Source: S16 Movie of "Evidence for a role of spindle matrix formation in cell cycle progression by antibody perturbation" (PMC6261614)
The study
The authors film living syncytial Drosophila embryos, in which many nuclei share one cytoplasm, by confocal microscopy. They study the spindle matrix, a membrane-less protein assembly described earlier around the microtubule spindle, and how other cell components relate to it during nuclear division. Some embryos in the study are injected with drugs or antibodies; no injection is mentioned for this one.

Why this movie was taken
It is part of the work on membranes during mitosis. The embryo expresses Rtnl1-GFP (green; Reticulon-like 1, an endoplasmic reticulum shaping protein that marks ER membranes) and Megator-mCherry (red; a nuclear protein used as the marker of the spindle matrix). The three panels appear, from their colours, to be merge (left), green alone (middle) and red alone (right). The movie has 139 frames covering 7 min 6 s, about 3 s apart if evenly spaced. No clock or scale bar is visible, and no scale is given.

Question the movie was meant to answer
Where are the ER membranes relative to the Megator-labelled region, and how do both change over time?

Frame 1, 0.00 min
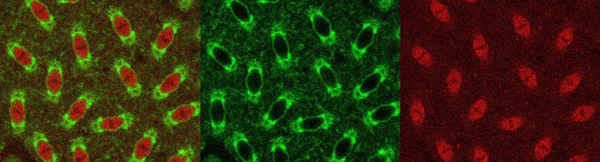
In the syncytial Drosophila embryo, nuclei share one cytoplasm and divide almost in step within minutes, without cytokinesis. In this embryo, mitosis is known to be semi-closed: nuclear pores disassemble and the envelope opens near the centrosomes, while ER-derived membranes persist around the spindle. Rtnl1-GFP marks the ER, particularly its curved tubules and sheet edges. Megator, the fly Tpr homologue, sits at the nuclear pore basket and in the nuclear interior during interphase, then spreads through the spindle region in mitosis. The movie asks whether membranes bound this Megator assembly, and whether the two change shape together. Elapsed times here assume the stated 7 min 6 s, but a sister Pdi-GFP movie captioned 11 min 35 s carries a clock that ends at exactly 7 min 6 s. The two lengths were probably swapped, so frames are probably 5 s apart and true durations about 1.6 times the labels.

The nuclei are already in mitosis, probably at metaphase. Each Megator domain is an elongated, spindle-shaped body, and many have a darker patch at mid-length, where aligned chromosomes probably exclude the protein; DNA and microtubules are unlabelled, so this staging is inferred. The ER forms a close-fitting envelope around each domain, thin along the flanks and thickened at both poles. Drug injections in other embryos show that astral microtubules gather Rtnl1 there, largely without dynein (PMC6932760). Rtnl1 is nearly absent inside, so Megator fills a space largely free of this ER marker. This resolution cannot show whether the envelope is continuous or has small polar openings. All the nuclei look alike, as expected of near-synchronous division.

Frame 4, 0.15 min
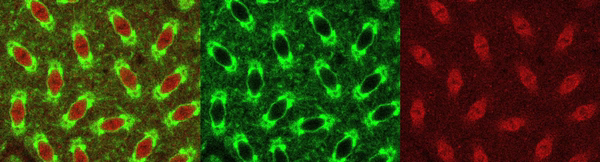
The spindles remain in metaphase over these three frames. Each ER envelope keeps its length to within a few percent, with thin flanks and thickened poles, and Megator still fills the interior, with the darker mid-length patch visible in many spindles. Nothing suggests that anaphase has begun, since no Megator domain loses that patch or divides, which fits a metaphase hold while the last chromosome attachments are probably being checked. Megator is not quite static, however: its faint ends creep toward the poles, extending each domain by about a tenth.

Rtnl1-GFP looks brighter in the current frame, but the rise comes in a single step between two frames, at every pole and in the cytoplasmic ER together, so it more likely reflects a detector or display change than new membrane arriving. Megator becomes slightly dimmer as it spreads lengthwise, which fits the same protein covering more of the spindle and does not show that it is leaving. The stable fit between the two suggests that membrane and Megator assembly share a boundary in this phase, though not which one sets it.

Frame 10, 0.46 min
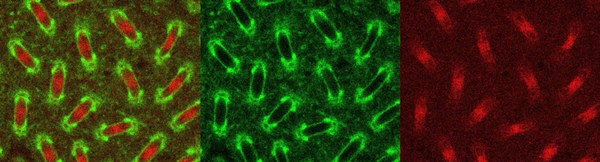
The nuclei have probably entered anaphase. The dark patch at mid-length of the Megator domains disappears, and Megator is now brightest at that same place, fading toward the poles. The simplest reading is that sister chromosomes have left the spindle equator and Megator occupies the space between them, although DNA is unlabelled. The switch is not perfectly synchronous: nuclei toward the right side change by about 0.31 min, and most others follow within some ten seconds, consistent with the mitotic waves known in these embryos, driven by Cdk1 inactivation and cyclin destruction.

The ER envelope reshapes at the same time. Its bowed flanks draw inward and straighten into nearly parallel walls, while the whole structure lengthens modestly and the polar ER forms broader, blunter caps. Spindle elongation pulling on a membrane of limited area could explain the narrowing. Rtnl1 stays largely outside, with no membrane visibly crossing the midzone, so Megator redistributes inside a still-enclosed space.

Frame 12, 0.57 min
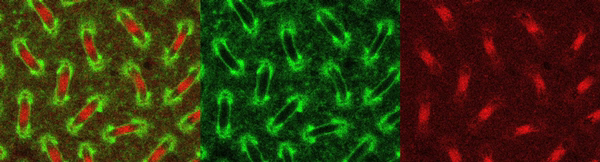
Anaphase continues, and Megator is withdrawing from the spindle ends into the midzone. Each Megator domain shortens into a compact central block with sharper ends, leaving a dim gap between it and the ER cap at each pole. The separated chromosomes probably occupy these gaps and exclude Megator, as the metaphase plate seemed to do, although loss of Megator binding sites near the poles could contribute. Nuclei on the right are again slightly ahead, with the gaps already clear by 0.51 min.

The ER caps widen into cups around these polar spaces, while the flanks stay thin and closely parallel, much as expected if membrane is gathering around each future daughter nucleus. Rtnl1 still marks no partition between the polar gaps and the central Megator. Membrane therefore bounds Megator along its sides, but no visible ER sets its new ends; chromatin or the central spindle may do so. The whole field drifts together, which could be cytoplasmic flow or sample movement.

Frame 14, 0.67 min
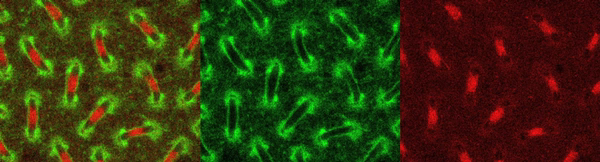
Late anaphase is progressing, and the nuclei on the left have caught up. Their Megator domains, still tapering toward the poles at the start of the interval, are now short central blocks with sharper ends. The ER envelopes lengthen only slightly, so Megator is contracting within its membrane sleeve and not simply following the membrane's shape.

The gaps near the poles become clearer, rounded dark pockets, several with a faint Megator rim on the polar side. Such a rim favours local exclusion by a compact body, probably the chromatin, over simple loss of Megator from the spindle ends, though the signal is weak. The Rtnl1-labelled caps hug these pockets more closely and stay much thicker than the flanks. Membrane is probably being concentrated around each future daughter nucleus, by astral microtubules or chromatin binding. Rtnl1 still shows no wall between pocket and midzone, so neither daughter appears enclosed on its inner side by this marker.

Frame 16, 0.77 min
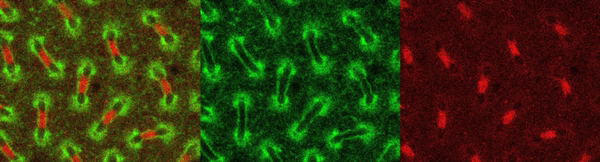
The nuclei are moving from late anaphase toward telophase, and each ER envelope is changing from a straight sleeve into a dumbbell. The polar ER caps curve around the dark pockets, making rounded chambers, while the flanks between them lie closer together and look wavy in some spindles, especially toward the right. Overall envelope length barely changes over these two frames, so this is mainly local remodelling, not further stretching. Membrane is probably wrapping the chromatin of each future daughter nucleus, while the flanks close in around a narrowing central spindle.

Megator shortens slightly further into a blunt-ended block confined to the waist, but it is no longer only being packed into the midzone. Its summed signal per spindle falls by about a sixth in this interval while the surrounding cytoplasm brightens slightly, so protein is probably beginning to leave the spindle region although both ER flanks still look unbroken. The pockets at the block's ends are now rounder and sharper in many nuclei, strengthening the case for exclusion by compact chromatin. Rtnl1 curves inward at the shoulders of some chambers but shows no clear wall across their inner side, so the pockets still appear to open onto the Megator-filled midzone. ER sheets poor in Rtnl1 could escape detection there.

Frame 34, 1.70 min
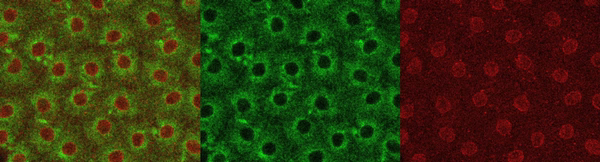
The embryo completes telophase: each shared spindle envelope is divided into two daughter nuclei, and Megator moves from the midzone into them. Rtnl1-marked ER first bridges the middle of the sleeve: thin bars cross the Megator block at mid-length in several spindles from about 0.82–0.93 min, dividing it into segments. The necks between this midzone and the polar pockets then narrow, and most daughters look walled off by about 1.1 min. The sleeve collapses by about 1.39 min into bright ER remnants, probably around the midbody, where Rtnl1 is also reported (PMC6932760), and these are fading by 1.70 min.

Midzone Megator fades throughout this sequence, down to about half its anaphase amount by 0.98 min, while the sleeve is still standing. Loss of enclosure therefore cannot be what starts its dispersal; disassembly of the central spindle, a cell-cycle signal or leaky membrane could. A dim haze lingers around each sister pair. Only after the daughters look enclosed, from about 1.4–1.5 min, does Megator become clear inside them, with a faint rim by 1.70 min. That order suggests import through newly assembled pores and docking at pore baskets, although this movie cannot show that the same molecules return. The nuclei round up and swell, while the ER relaxes from thick caps into diffuse halos.

The whole field of spindles has meanwhile shifted by about one envelope length toward the side that entered anaphase first, between about 0.4 and 1.0 min, then starts to drift back. Collective nuclear movement after anaphase onset is known in these embryos (PMC3813724).

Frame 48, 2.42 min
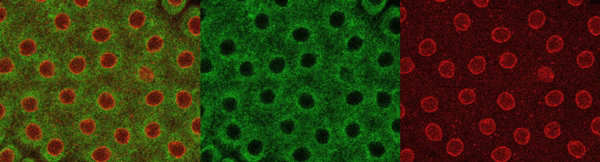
The daughter nuclei are entering interphase and rebuilding their envelopes. Megator's faint rim sharpens into a continuous bright ring around nearly every nucleus, roughly doubling in brightness, while the weaker interior signal changes little. This fits Megator docking at pore baskets as pores assemble, supplied by continued import from the cytoplasm, and the nuclei also grow by about half in sectional area. Megator's boundary is now the nuclear envelope, just inside the surrounding ER, and Rtnl1 stays low within the nuclei.

The ER disperses from its mitotic arrangement. The bright remnants between sisters shrink and are nearly gone by about 2.2 min, while the perinuclear halos flatten into a more even cytoplasmic network, probably as midbody and astral microtubules reorganise. The whole field of nuclei continues to drift back from its anaphase displacement.

One nucleus right of centre loses its dark Rtnl1-free interior from about 1.9 min and shows Megator as a patchy disc without a clear rim. It has most likely shifted in depth, so the section grazes its envelope; abnormal sinking cannot be excluded.

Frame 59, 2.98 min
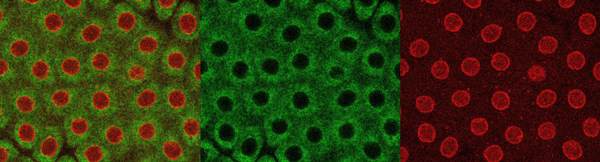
The daughter nuclei continue into interphase, growing modestly and filling with Megator. The Megator rim remains on nearly every nucleus, but the interior brightens steadily, so rim and nucleoplasm contrast less than at 2.42 min. Continued import through the rebuilt pores is the likely cause, with protein accumulating inside faster than it docks at pore baskets. Rtnl1 remains excluded from the nuclei, so the two markers still meet at the nuclear envelope.

The ER begins to gather again around individual nuclei, since the even network of 2.42 min gives way to more distinct perinuclear halos, probably organised by centrosomal microtubules. Near the field's corners, dark gaps widen between ER islands that each surround a nucleus. These are probably spaces between cortical buds, more exposed where the curved surface meets the section.

The faint nucleus right of centre regains a small Rtnl1-poor centre inside an ER ring, while its Megator disc becomes rounder. That favours a grazing section over abnormal sinking.

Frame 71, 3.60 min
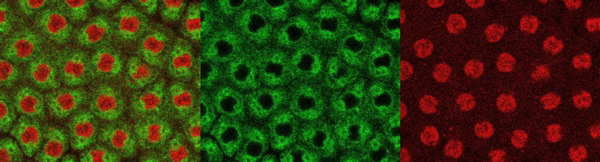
The nuclei are re-entering mitosis, passing from late interphase or prophase into nuclear envelope breakdown. Megator keeps filling the interior until about 3.4 min, so the rim loses contrast gradually while its own brightness barely drops; by about 3.5 min no rim stands out. Continued filling explains part of this, and disassembly of pore baskets as Cdk1 activity rises probably explains the rest. Breakdown does not visibly flood the cytoplasm: the total Megator signal in each nuclear territory holds steady from 3.4 to 3.6 min. It becomes mottled and brighter as that territory shrinks, perhaps because condensing chromosomes exclude it in patches.

By 3.60 min many nuclei are notched, often on opposite sides, and Rtnl1-rich ER presses into the notches. Centrosomes, unlabelled here, probably sit there, with their microtubules indenting and opening the envelope. Nuclei toward the right notch first, by 3.50 min. The ER meanwhile condenses steadily into thick halos separated by Rtnl1-poor cytoplasm, yet stays outside the Megator region. In other embryos Rtnl1 likewise accumulates at the nuclear envelope as mitosis begins (PMC6932760), so this gathering is probably mitotic preparation.

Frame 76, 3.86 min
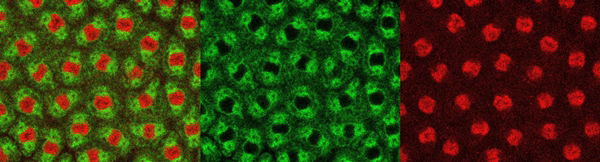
The nuclei are passing through prometaphase, converting notched nuclei into short bipolar spindles. Megator domains become slightly smaller and brighter, and on the right the notches fill out into flat or blunt ends by about 3.76–3.86 min, giving squarish bodies; many nuclei further left are still notched. Microtubules have probably entered through the indented poles, with Megator spreading into the space they occupy. The brightening fits the same protein held in a smaller territory, though further recruitment is possible. In a few right-hand nuclei, dark streaks lie across the middle, roughly perpendicular to the pole axis, probably chromosomes beginning to align.

Rtnl1-marked ER becomes more polarised, thickening into two opposing caps while the flanks thin to a narrow line, most clearly on the right. Small Rtnl1-poor spots within some caps probably mark centrosomes, whose asters would gather this membrane. Rtnl1 remains outside the Megator domain, so the enclosure seen at metaphase is being rebuilt around it as both change shape together.

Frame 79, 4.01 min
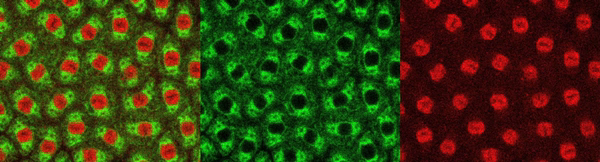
The nuclei continue through prometaphase, with their chromosomes probably congressing to the spindle equator. The dark streak across Megator becomes sharper in the right-hand nuclei and appears in several others, lying roughly perpendicular to the pole axis. This fits exclusion by an increasingly compact chromosome plate, although DNA is unlabelled.

The left-hand nuclei are catching up: most of their notches fill out, as expected if Megator spreads with the growing spindle into space once indented by the centrosomes. Several squarish Megator bodies on the right become slightly longer along the pole axis and narrower across it, an early step toward the spindle shape seen at metaphase.

The Rtnl1-marked ER follows this change, with rounded flanks closely lining Megator and thick caps retaining Rtnl1-poor spots, probably centrosomes. Rtnl1 remains outside throughout, so membrane and Megator reshape together.

The faint nucleus right of centre also has two polar caps, so it is dividing with its neighbours, further supporting a depth effect.

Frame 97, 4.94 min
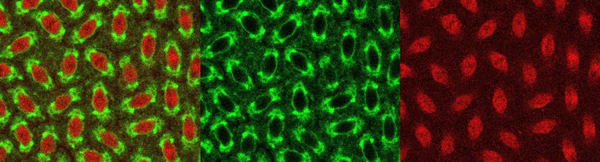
The nuclei complete spindle assembly, pass through a brief metaphase, and on the right probably begin anaphase. Most of the shape change comes early: by about 4.32–4.48 min the squarish Megator bodies have lengthened and tapered into spindle shapes, many crossed by a dark streak, probably the aligned chromosome plate. They then lengthen only slowly until 4.78 min. By 4.94 min several right-hand domains have lost the streak, become narrower and are brightest at mid-length, repeating the earlier anaphase signature. Nuclei further left remain broader, so the right side leads again.

Megator is not fully retained during metaphase. Its summed signal per spindle falls by roughly a seventh between about 4.4 and 4.94 min as the cytoplasm between spindles brightens slightly, so a little protein probably escapes, perhaps through open poles, although some could move out of the section.

The Rtnl1-marked ER elongates with Megator and stays outside it. Its caps become brighter and more compact while the surrounding halos thin, as expected if microtubules gather membrane toward the poles. In the right-hand spindles the flanks then straighten as Megator narrows, so the boundary stays shared during this change too, though which component leads remains unresolved.

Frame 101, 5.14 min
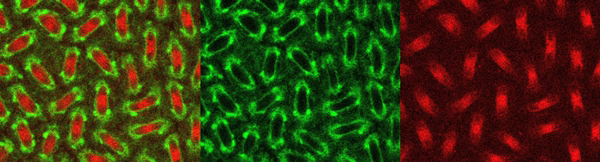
Anaphase spreads across the embryo, repeating the first division's sequence. Right-hand spindles concentrate Megator at mid-length by about 5.04 min. Most others follow by 5.14 min, although several on the left remain broader, so the right side still leads by several seconds. The midzone brightens as the ends dim, which fits Megator redistributing along the spindle, though the movie cannot trace individual molecules.

In the most advanced spindles, Megator's ends become concave or forked by 5.09–5.14 min, with faint arms running along the flanks beside a darker centre. That shape favours local exclusion by chromosomes moving poleward over uniform loss of Megator from the ends; DNA remains unlabelled.

The Rtnl1-marked flanks straighten into nearly parallel walls as the envelopes lengthen modestly and narrow, while the polar ER opens into broader caps. Because ER still extends past Megator's bright core to the poles, the two now share the sides but increasingly not the ends.

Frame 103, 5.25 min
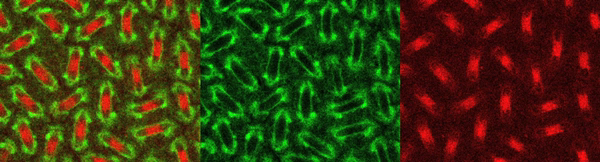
Anaphase is advancing, and Megator is withdrawing from the spindle ends into the midzone, as it did in the first division. In right-hand spindles the forked ends resolve within these six seconds into compact, blunt blocks. Many left-hand domains still taper toward the poles, so the right side keeps its lead.

The fading arms show how the polar gaps form. In a few right-hand spindles, thin Megator strands persist along the flanks after the centre has darkened, and by 5.25 min some curve into a faint outline around a dark pocket. A residual layer squeezed between separating chromatin and the membrane would produce this, strengthening the case for local exclusion, although DNA is unlabelled and loss of binding near the poles may also contribute.

Rtnl1-marked ER keeps its thin, nearly parallel flanks while its polar caps broaden around these gaps. Envelope length changes little, and no ER visibly crosses at Megator's new ends, so the membrane bounds Megator's sides but does not appear to set where it stops.

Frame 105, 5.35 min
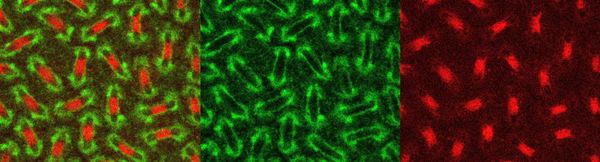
Anaphase is advancing, with the left-hand nuclei catching up and Megator condensing into the midzone across the field. Left-hand domains that still tapered at 5.25 min are shorter and blunter by 5.35 min, so the right side's lead is narrowing.

In the right-hand spindles, the Megator arms beside the polar pockets shorten from frame to frame, leaving only stubs at the corners of a blunt block. The loss runs from the pole inward, as expected if chromatin presses against the membrane and displaces the remaining layer. The midzone block does not brighten in return, and the summed Megator signal per spindle drops by about a tenth as the cytoplasm brightens, so some of this residue probably disperses instead of joining the block. DNA is unlabelled. The faint polar outlines seen at 5.25 min also fade, so they were probably transient remnants, not an early nuclear rim.

The Rtnl1-marked envelopes lengthen slightly further, while their caps broaden and curve around the pockets and the flanks stay thin. No ER wall appears at Megator's blunt ends, so its shortening still proceeds inside a longer membrane sleeve.

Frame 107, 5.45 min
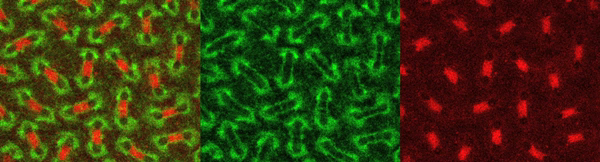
The nuclei are moving from late anaphase toward telophase, and their ER envelopes are becoming dumbbells, as in the first division. Rtnl1-marked caps curl into rounded chambers around the polar pockets, while the flanks draw together and turn wavy in several central and right-hand spindles. Overall length barely changes, so membrane is probably being remodelled locally around each future daughter's chromatin as the central spindle narrows. The whole field is again sliding toward the side that divides first, as in the first anaphase, which favours a mitosis-linked flow over sample movement.

Megator's remaining corner stubs mostly disappear, leaving blunt blocks in the waist, including on the left, where tapered ends have largely gone. The blocks also lose protein: summed Megator per spindle drops by about a seventh while the ER flanks still look unbroken. Several pockets are now round and darker than the surrounding cytoplasm. Simple loss of binding should leave them near cytoplasmic level, so this further favours exclusion by a compact body, probably chromatin.

By 5.45 min, Rtnl1 curves inward at the chamber shoulders, and faint bars begin to cross the Megator block itself, near its middle, in one or two spindles. They are close to the noise, but their position repeats the first division, where ER bridged the midzone before the daughters were walled off; most pockets still look open to the midzone.

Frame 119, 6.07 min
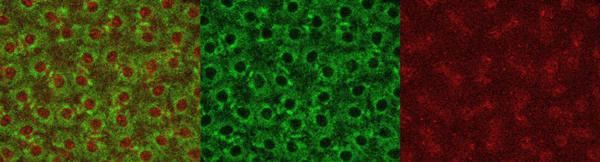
The embryo completes telophase again, with the ER partitioning each spindle envelope into two daughter nuclei. The faint bars at 5.45 min become clear Rtnl1-marked rungs across the Megator midzone by about 5.56 min, and the necks on the inner side of many pockets then narrow until the daughters look walled off by 5.66–5.76 min. Membrane therefore bridges the middle of the sleeve at least as early as it closes around the daughters, as in the first division. The sleeve pinches into a ladder whose rungs divide Megator into small segments, and by 6.07 min it is reduced to short bright bars, probably around the midbody.

Midzone Megator keeps dimming, to about half its anaphase amount by 5.66 min while flanks and rungs remain visible, and only diffuse traces persist at 6.07 min. The cytoplasm between spindles brightens until about 5.7 min, so much of the protein probably disperses there. The sleeve does not hold it in; leaky membrane or loss of binding to the disassembling central spindle could explain this.

The daughters round up after enclosure and lose their Megator-dark interiors. By 6.07 min several, mainly on the right, are faintly brighter than the cytoplasm, consistent with early import. The merge exaggerates this filling because Rtnl1 is absent there.

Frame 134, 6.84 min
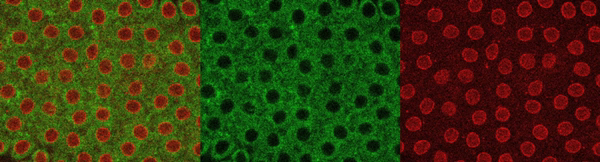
The daughter nuclei enter interphase, importing Megator and rebuilding their envelopes as they did after the first division. Megator first appears inside them as faint, mottled discs, widespread by 6.17 min. A rim emerges by about 6.33 min, earliest in right-hand nuclei, and forms a sharp ring around nearly every nucleus by 6.69–6.84 min. Interior before rim suggests that import begins before most Megator docks at pore baskets; in human cells, pores arrested without an import-competent channel likewise fail to recruit Tpr (PMC13561880). The cytoplasmic haze falls as the nuclei brighten and grow by more than half in sectional area, fitting uptake of protein dispersed from the midzone, though individual molecules are not traced.

The Rtnl1-marked bars between sisters shrink and mostly vanish by 6.69 min, and the perinuclear halos relax into an even network, probably as midbody and astral microtubules disassemble. Rtnl1 stays outside the nuclei, so Megator has exchanged the spindle's ER sleeve for a boundary at each nuclear envelope. A few nuclei with poorly cleared Rtnl1 and patchy Megator are probably sectioned near their surface.

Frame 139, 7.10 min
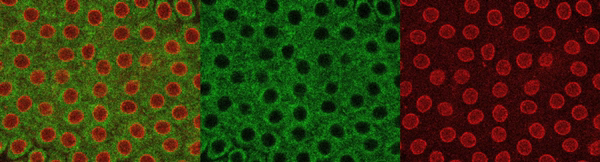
The daughter nuclei settle further into early interphase, changing only slightly over these five frames. Megator's rims become a little brighter and more continuous, and many nuclei enlarge slightly, while the interior keeps a mottled, weaker signal. This fits continued import and docking at pore baskets, with the mottling perhaps reflecting exclusion by decondensing chromatin.

Rtnl1-marked ER remains an even network outside the nuclei, apart from distinct rings around a few nuclei near the corners, probably where the section cuts the curved cortex. The few hazy nuclei also persist, consistent with grazing sections.

Across two divisions, the movie shows Megator lying inside an ER-lined space that changes shape with it. In anaphase Megator contracts into the midzone while that space lengthens, then leaves it before the sleeve breaks up, and it re-enters the nuclei after ER partitions the daughters. Shared timing alone cannot show which component shapes the other. The two anaphases lie about 4.6 min apart by the labels, too short for cortical syncytial cycles; with frames 5 s apart, as the sister movie's clock suggests, they lie about 7.6 min apart, close to the 8–9 min usually reported for early cortical cycles.

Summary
Nuclei sharing one cytoplasm divide nearly in step, while the Rtnl1-marked ER encloses each spindle region and Megator fills it. The movie covers two anaphases. At 0.00 min, probably metaphase, Megator forms spindle-shaped bodies inside close-fitting ER with thick polar caps. From about 0.31 min Megator gathers at mid-length, then shortens into a midzone block by 0.77 min as the ER lengthens and becomes a dumbbell. Megator begins to leave the spindle from about 0.7 min. ER bars cross the midzone from 0.82–0.93 min, and the ER then closes around the daughters as the sleeve between them pinches apart. Megator appears in the daughters, forming a nuclear rim by 1.70 min that is sharp by 2.42 min.

The interior fills until the rim no longer stands out, at about 3.5 min, as mitosis restarts. Notched nuclei become short bipolar spindles by 3.86 min and metaphase-like spindles by about 4.3–4.8 min. Anaphase begins from about 4.94 min and ER partitions the daughters by 5.66–5.76 min. Megator rims are back by 6.84 min, persisting at 7.10 min. After each anaphase the whole field slides by roughly two-thirds to one envelope length, then returns. Chromosomes, microtubules and centrosomes are inferred, being unlabelled. The stated duration was probably swapped with a sister movie's, so true intervals are probably about 1.6 times the labels.

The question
ER lies outside the Megator region and closely lines it from prometaphase to metaphase (3.86, 0.00 min), and both reshape together. In anaphase they share flanks but not ends: the ER sleeve lengthens by about half while Megator contracts to a short block inside it (0.77, 5.45 min). Megator's total stays level while it gathers at mid-length, then falls by about half before the sleeve breaks up. ER then partitions the daughters, and Megator is rebuilt inside them (7.10 min). The movie answers location and order clearly, and the repeat division strengthens this. It answers only partly how they are related: it cannot show whether the envelope is continuous, whether membranes poor in Rtnl1 are present, or whether membrane shapes Megator, Megator shapes membrane, or microtubules shape both.

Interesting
1. Megator develops blunt anaphase ends with no visible ER wall, beside round pockets darker than cytoplasm (0.77, 5.45 min). Separating chromatin probably excludes it; confidence is moderate to high. Add a histone marker, and block chromosome separation to see whether the pockets fail to form.

2. Megator leaves the midzone from about 0.7 and 5.35 min, while the ER flanks still look unbroken, and the cytoplasm brightens. Enclosure alone does not retain it; the central spindle or cell-cycle state may, although leaky membrane would look similar. Confidence is high for the order, low for the cause. Image microtubules and an inert tracer of similar size, and depolymerise microtubules acutely in late anaphase.

3. The first ER partitions cross the middle of the Megator block (0.82–0.93, 5.45–5.56 min), at least as early as the necks around the daughters close. They may be the start of the ER remnants at the midbody. Confidence is moderate, since the first bars are faint. Repeat with a midzone marker and a second ER marker.

4. Megator fills the second-division daughters (6.07–6.17 min) before a rim emerges (about 6.33 min), suggesting import before most pore-basket docking. Confidence is moderate, since a weak early rim could be missed. Compare with an import reporter and Nup107 or Nup153, photoconvert midzone Megator to test reuse, and inhibit import.

